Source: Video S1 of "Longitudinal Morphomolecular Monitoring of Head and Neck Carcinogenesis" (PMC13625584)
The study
The authors build a thin forward-viewing fibre probe combining optical coherence tomography (OCT, tissue structure) with Raman spectroscopy (molecular composition). They use it repeatedly on the tongues of anaesthetised C57BL/6 mice, given either the carcinogen 4NQO in drinking water or plain water.

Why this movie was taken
It shows the probe's paired recording in vivo. Nothing is labelled. Left: grey-scale OCT cross-section, depth running downwards, brighter where more light is scattered back; the field is about 1 mm wide. The paper says the horizontal bright line at the top is the fibre-tip reflection; it does not name the second line. Right: Raman spectrum, 800-1800 cm-1, intensity axis without units. OCT ran at 46 frames per second and each spectrum took 1 s; the movie's playback rate is not stated, and there is no clock or scale bar. The caption is only a file name, so the mouse's treatment, week and tongue site are unknown.

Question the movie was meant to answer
What do the OCT image and Raman spectrum look like when recorded together from living tissue, and how steady are they over time?

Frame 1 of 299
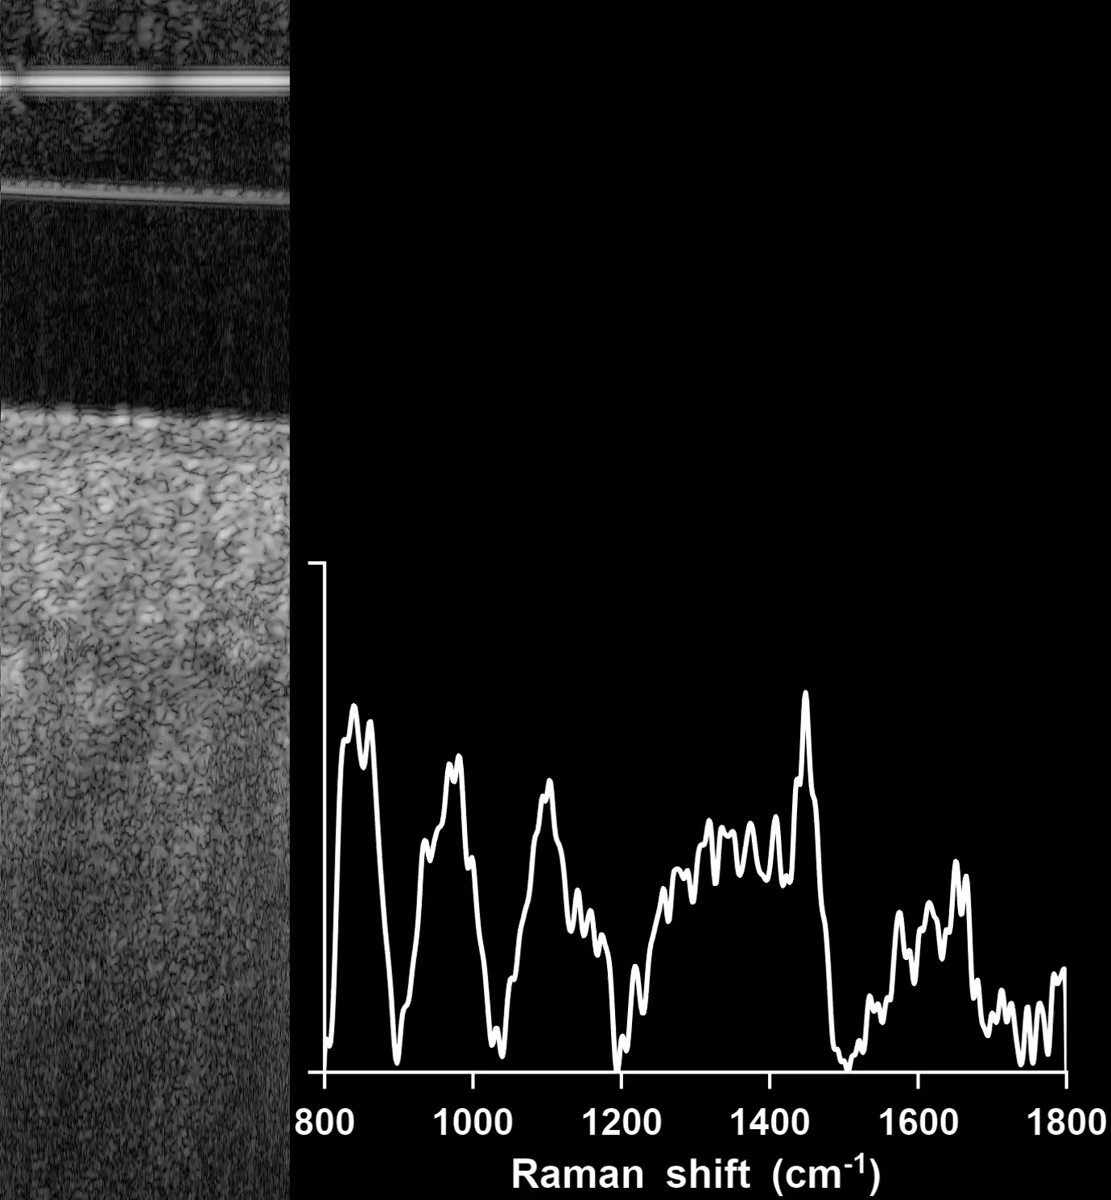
The system is the living tongue mucosa of an anaesthetised mouse, where stratified squamous epithelium covers a collagen-rich, vascular lamina propria and then striated muscle. Basal cells normally divide and their daughters flatten and keratinise toward the surface; 4NQO damages DNA and can push this renewal toward dysplasia and carcinoma. The probe asks whether tissue layering and chemistry can be read together, and how steadily.

At this moment the mucosa presents a nearly flat, slightly tilted surface without obvious papillae, below a weakly scattering zone. A mouse tongue is rounded, so the tissue may be pressed flat against the probe; a related oral probe rests a flat silica window on the mucosa (PMC13557451), and the second line could be an inner surface of such a window. A thin bright surface line, a dimmer band and brighter tissue follow in depth. In human oral OCT that order is keratin, epithelium and lamina propria (PMC3414779), so the same layering is a reasonable guess here. Speckle blurs the borders, and I cannot judge whether this mucosa is normal.

Proteins and lipids together give the sharpest Raman band, near 1450 cm⁻¹ (CH₂/CH₃ bending). The weaker signal around 1650 fits protein amide I with lipid C=C, and the broad 1250–1350 region fits amide III and CH modes. Phenylalanine's usual line near 1004 is only a shoulder at most. The broad humps below 1150 may include residual fibre background, and the fine ripples are probably noise, so they are not safe molecular evidence.

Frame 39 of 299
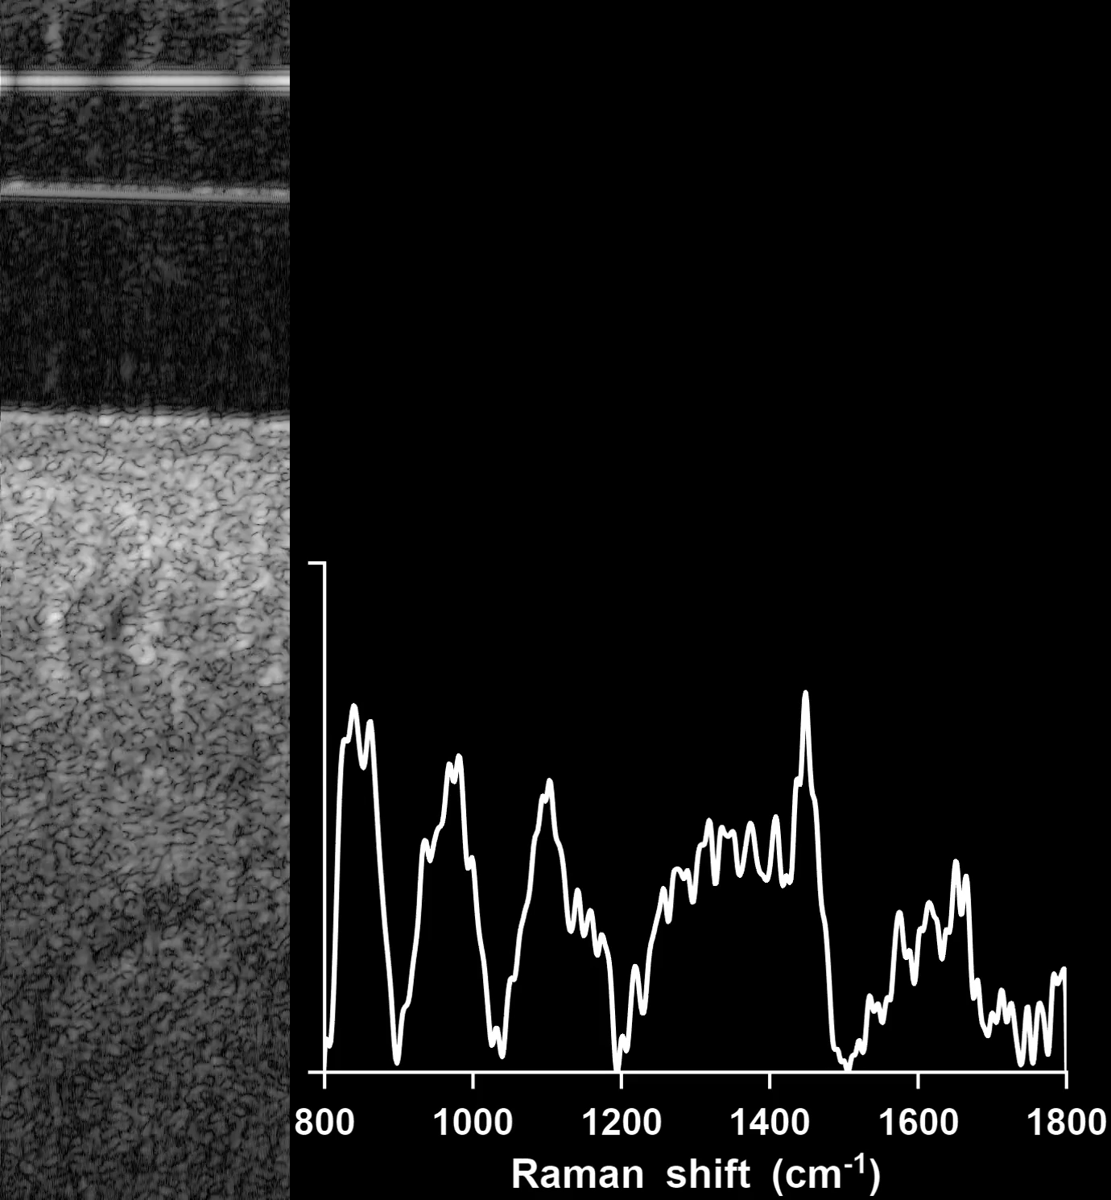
The deeper tongue is sliding back and forth beneath a surface that stays put, in two brief jolts with a calm stretch between. In the first few frames a weakly scattering pocket lies on one side, and the deep tissue is finely streaked. Within two frames a pocket is on the other side, with a bright scatterer about 0.1 mm beside it. The pair drifts slowly outward for some 15 frames, starts back, and is then replaced for one frame by a deeper, streaked pocket on the first side as the deep tissue streaks again.

The pair next reappears nearer mid-width with the same spacing, its pocket fainter, and stays there. That fixed spacing makes speckle unlikely and suggests the same two structures have shifted by roughly 0.2 mm; the deeper pocket is probably a separate one. A vessel lumen beside a collagen or muscle bundle fits, but a duct or a gap between fibres would too. Streaks fill the deep tissue as well as the pocket, so they suggest brief fast motion, perhaps a breath or a muscle twitch, rather than blood flow alone.

The Raman trace is identical, ripples included, so this is one held spectrum and not yet evidence of chemical stability.

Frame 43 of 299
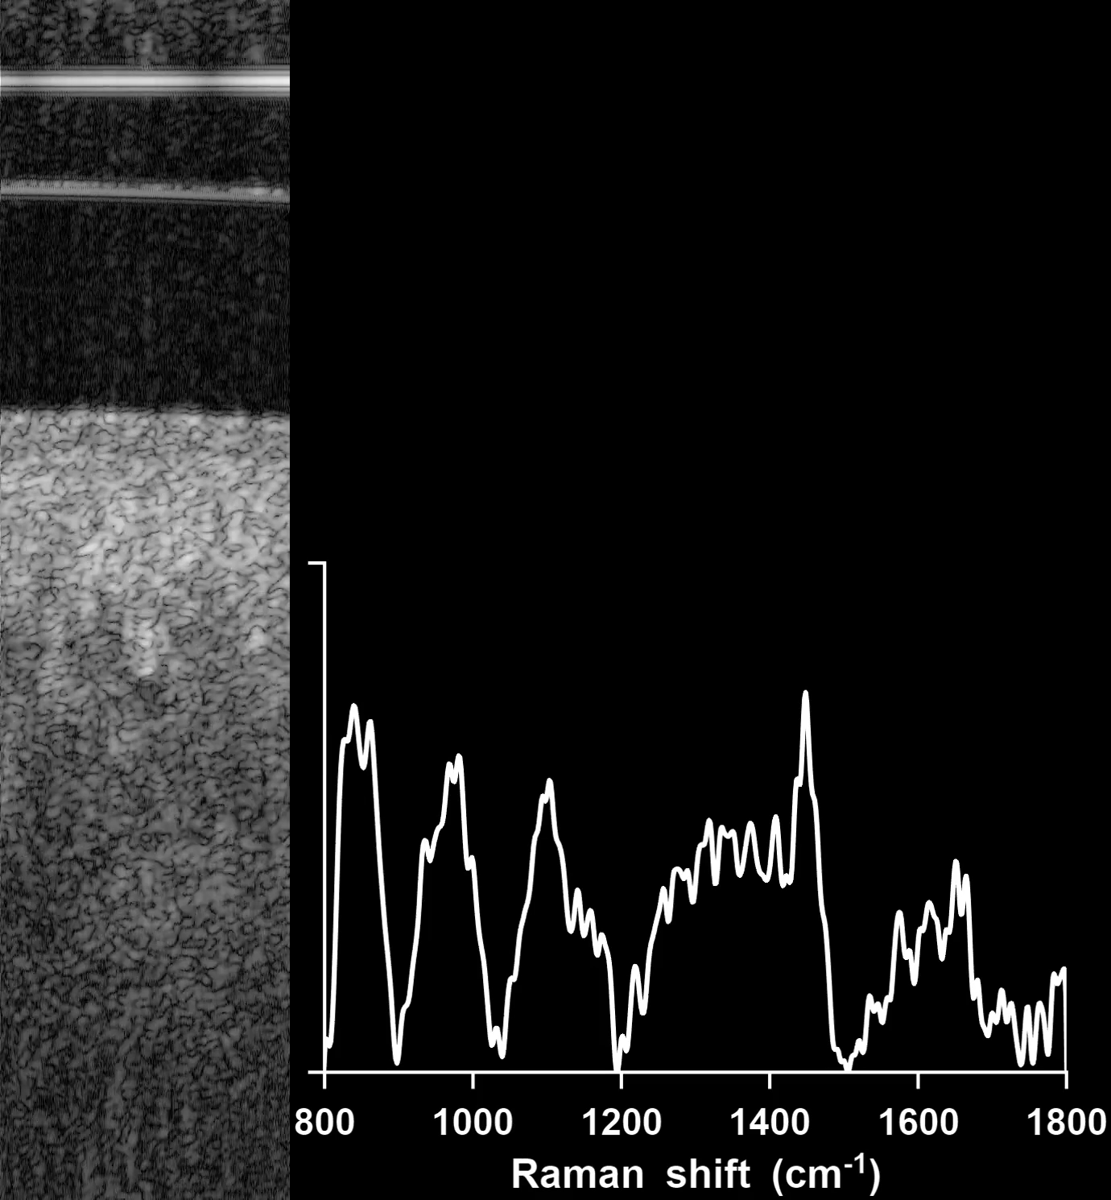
The deeper tongue is almost still, so the same compact, strongly scattering structure stays just below the brightest tissue at mid-width, where it has been since the last jolt. The surface keeps its height and tilt, and neighbouring frames now share more of their speckle in the upper tissue than in most steps so far. The structure therefore is not forming; its brightness only fluctuates, while a fainter neighbour on one side dims.

It could be a collagen bundle, a muscle fascicle or a small nerve, where refractive index changes sharply. The same column also brightens faintly above the fibre-tip line, where there is no tissue, so part of its strength may be optical.

The faint pocket beside it fades in these frames. It kept a constant spacing from the scatterer earlier, so it is more likely a real structure leaving the thin imaging plane than speckle, though it shows no flow. The Raman spectrum is still the held trace, giving no new chemistry.

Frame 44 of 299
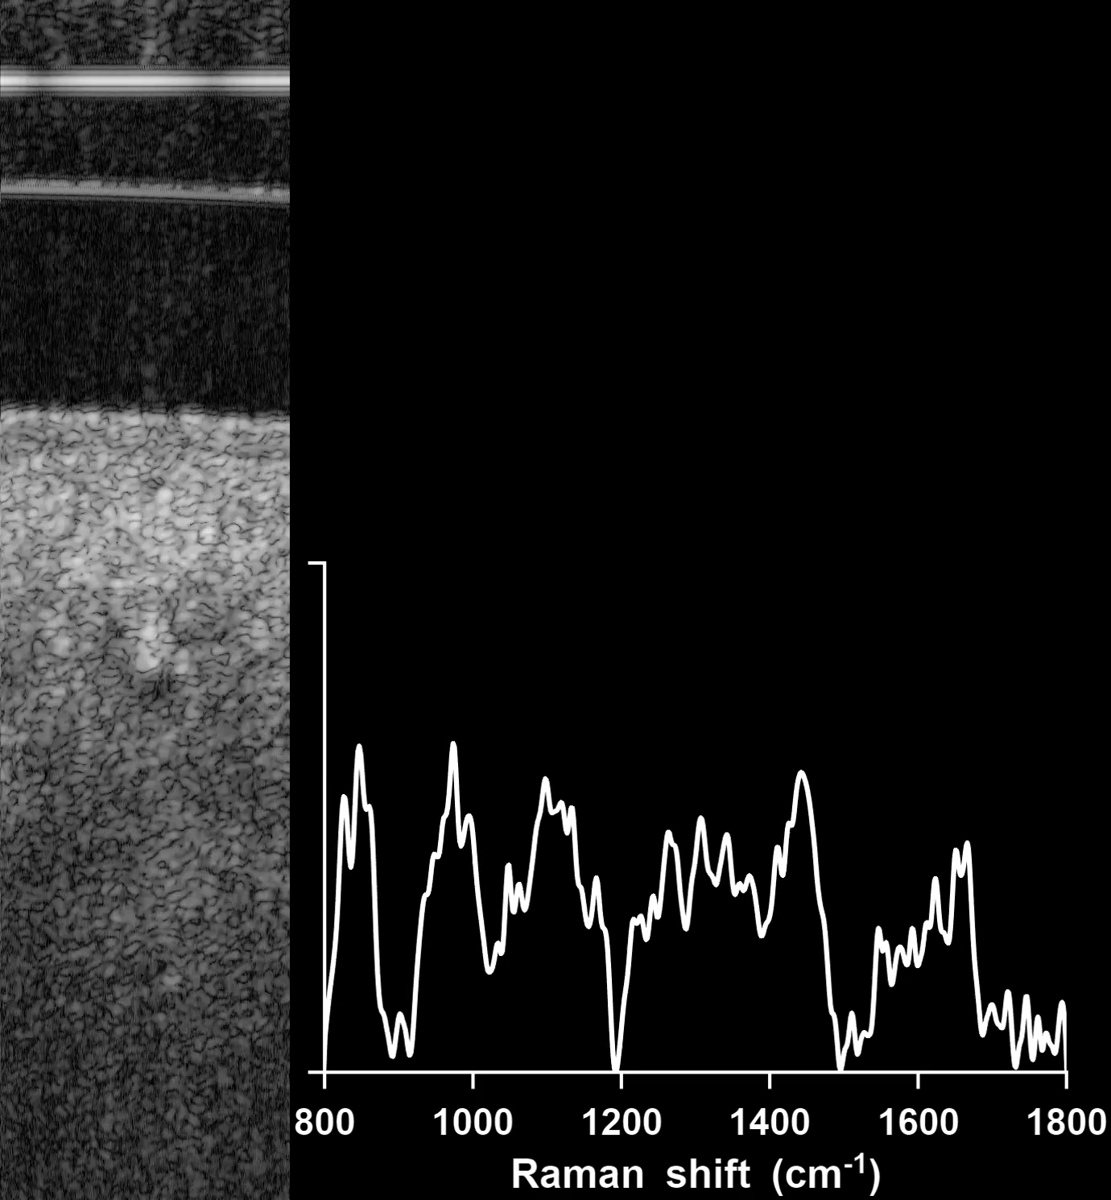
The mucosa has now been read chemically a second time, and the spectrum keeps its broad pattern while its fine detail changes. Proteins and lipids again give a CH₂/CH₃ band near 1445 cm⁻¹, though lower and broader than before, with amide III and CH modes across 1250–1350 and amide I with lipid C=C near 1660. The same humps below 1150 recur, and the deep minima near 1195 and 1500 return, perhaps partly set by background subtraction.

The narrow ripples are rearranged, supporting the earlier view that they are mostly noise. Separate peaks near 1265, 1305 and 1340 would fit lipid and protein modes, but need to recur. Phenylalanine still shows no clear line.

The tissue shows no matching structural change: its surface stays put and the compact scatterer remains at mid-width. The abrupt switch is therefore a new 1 s reading, roughly matching 43 held frames at 46 per second, and most likely reflects measurement noise, perhaps with slight slippage, rather than altered tissue composition.

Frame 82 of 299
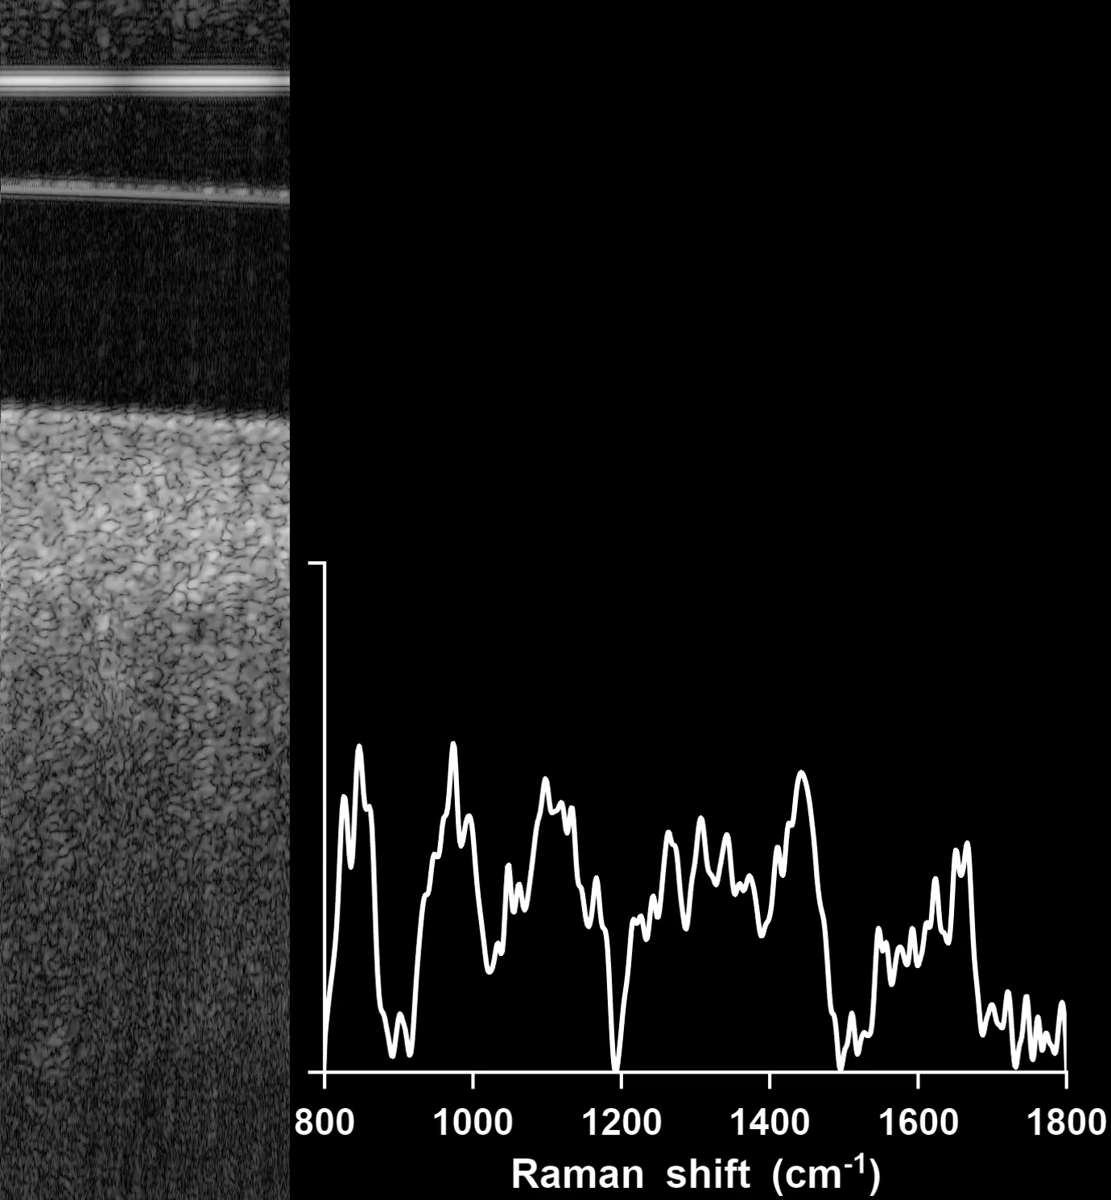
The deeper tongue slides sideways beneath the probe, and at the end it is abruptly jolted, while the surface holds its height and tilt. A weakly scattering pocket starts directly beneath the compact scatterer, then travels about 0.3 mm toward one edge over some 15 frames and is lost there. The scatterer shifts less, stays visible above and behind the pocket, and fades later. They are therefore two structures moving unequally, as when tissue is sheared or slips obliquely through the imaging plane. Speckle would not follow so continuous a path, so the pocket is probably real: a vessel lumen, a duct or a gap between fibres.

The tissue is then fairly uniform and quiet until the current frame, when the deep tissue loses its worm-like speckle and becomes finely streaked along depth, as in the first frames. A jerk, from breathing or a twitch of the tongue muscle, could decorrelate neighbouring depth scans this way. The empty zone above the tissue is streaked too, so noise may contribute.

The Raman trace is the held second reading, so it cannot say whether this motion affects the chemistry.

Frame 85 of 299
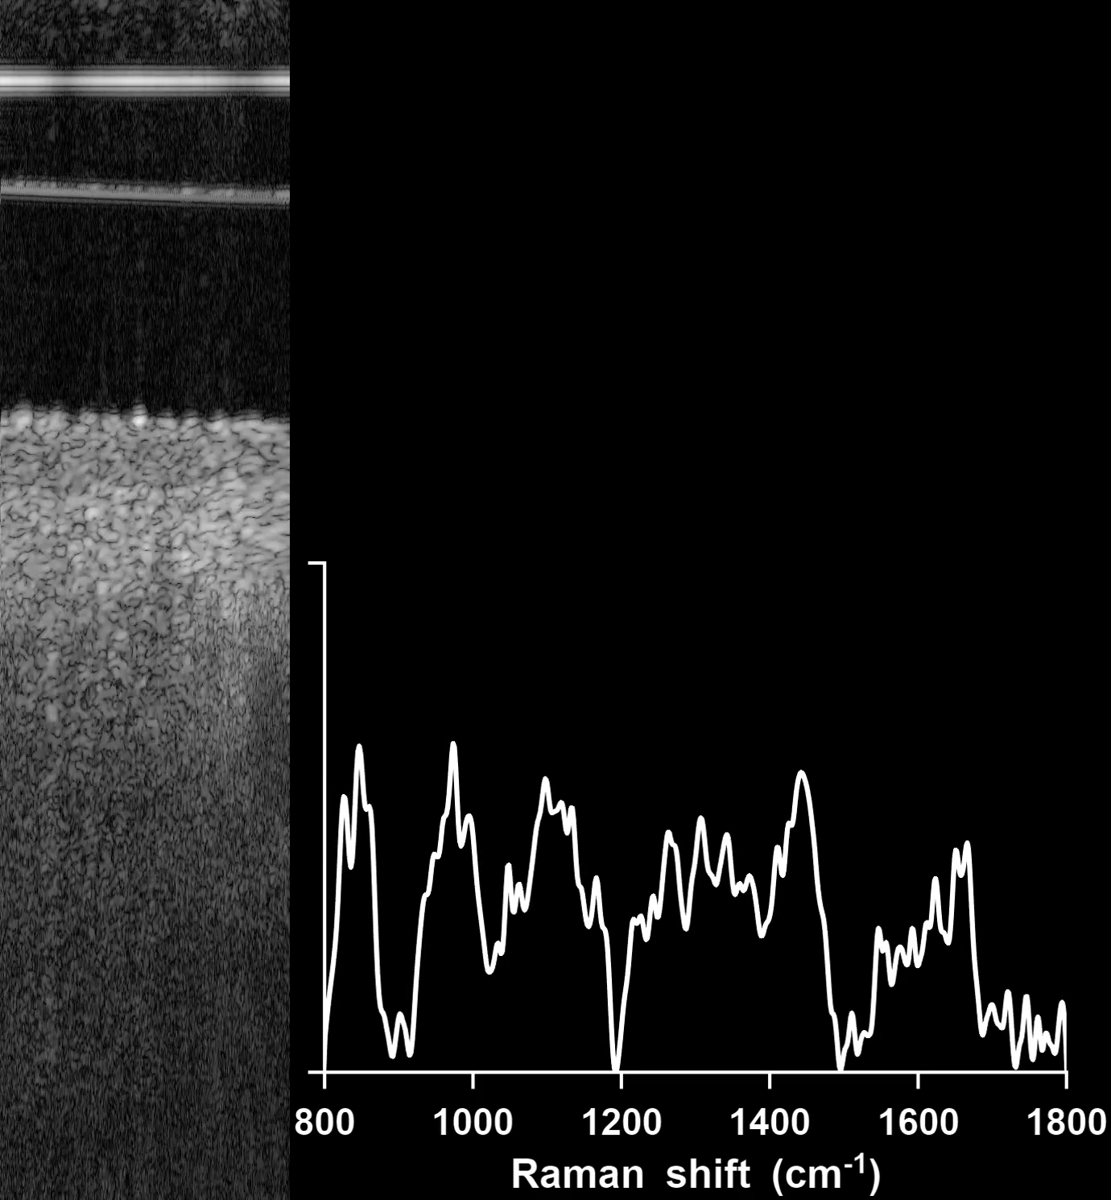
The deep tongue tissue is being jolted while the mucosa against the probe moves less. In all three frames fine streaking spans the width beneath the bright upper tissue, strongest first at one edge, then near the other, then back at the first and reaching well inward. The tissue directly above keeps coarse speckle, so the motion increases with depth. Striated tongue muscle twitching or being pulled by a breath beneath mucosa held against the probe would do this. Red cells can also scramble signal in a vessel and beneath it (PMC8785979), but a streaked zone that changes sides and fills the width is poorly explained by one vessel.

The smooth surface line gives way within one frame to a beaded edge, while the tilt flattens slightly. Epithelium cannot reshape this fast. The tissue has probably slipped along the contact surface, bringing rougher keratin, low papilla tips or trapped saliva under the beam; speckle at a strong reflection could mimic some beads.

The low, even signal at great depth may add to the streaking there, but it cannot explain the bright streaked zone. The Raman trace is still the held second reading.

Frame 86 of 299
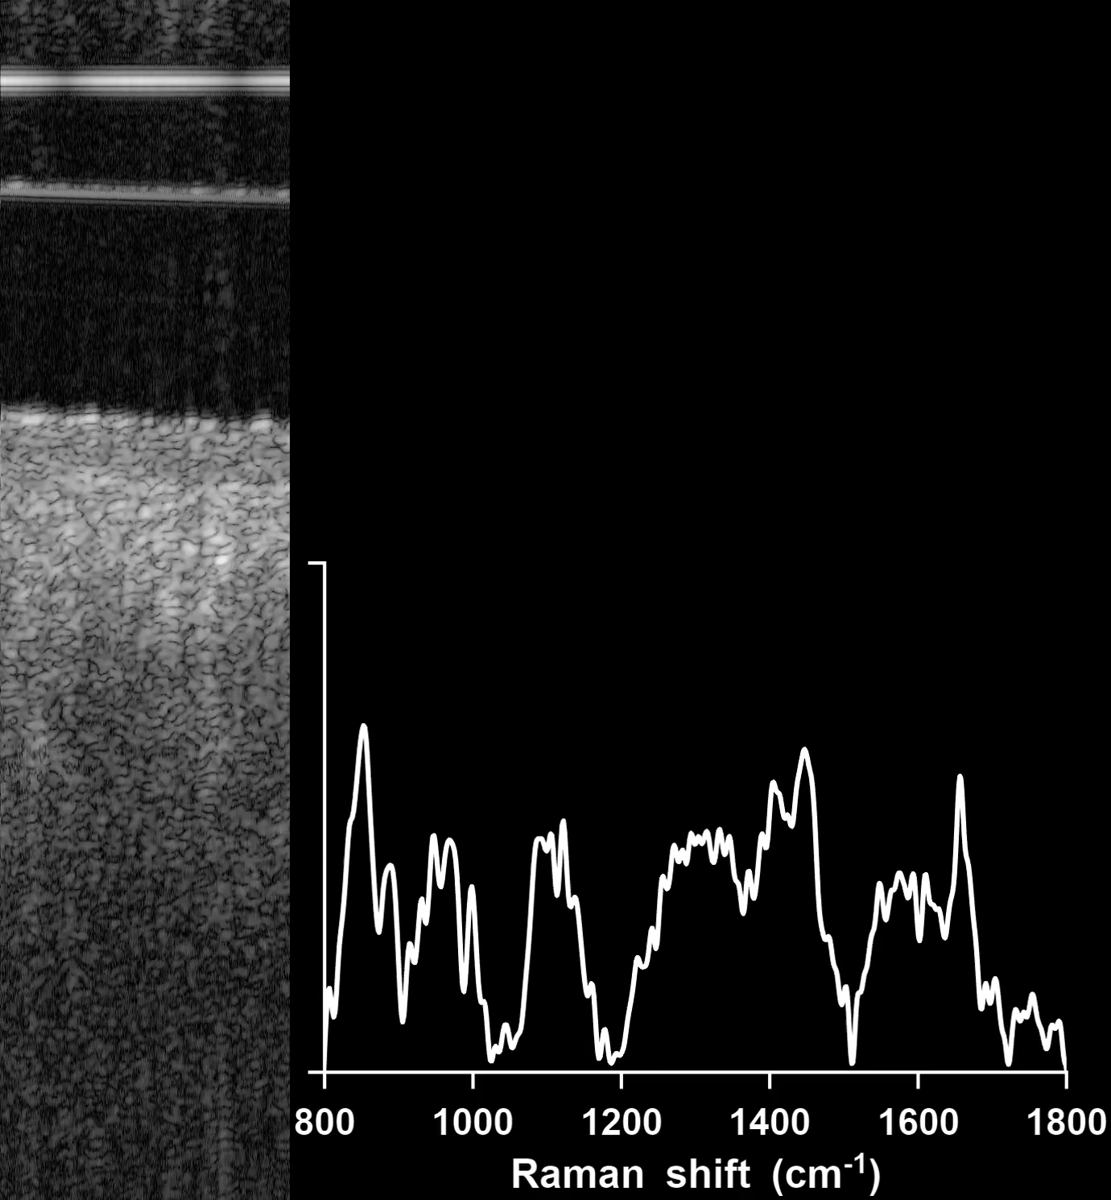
The mucosa has now been read chemically a third time, 42 frames after the second reading, roughly the stated 1 s acquisition. Proteins and lipids keep the CH₂/CH₃ band near 1447 cm⁻¹, and a sharper peak near 1657 again fits amide I with lipid C=C. The separate peaks near 1265, 1305 and 1340 have merged into one plateau, so they should not be assigned individually. A narrow peak near 1000 lies close to phenylalanine's line, but it is ripple-sized and needs to recur. All three traces enclose the same area within about 2%, so they appear normalised and band heights are only relative. Composition could not plausibly change this much in a second; noise, background subtraction and perhaps slippage are likelier.

The tissue keeps its height and beaded edge, though the beads rearrange. Coarse speckle returns across the deep tissue within one frame at similar brightness, so low signal alone did not cause the streaking. A brief jerk that has now stopped, stronger in muscle than in the mucosa above, fits this best.

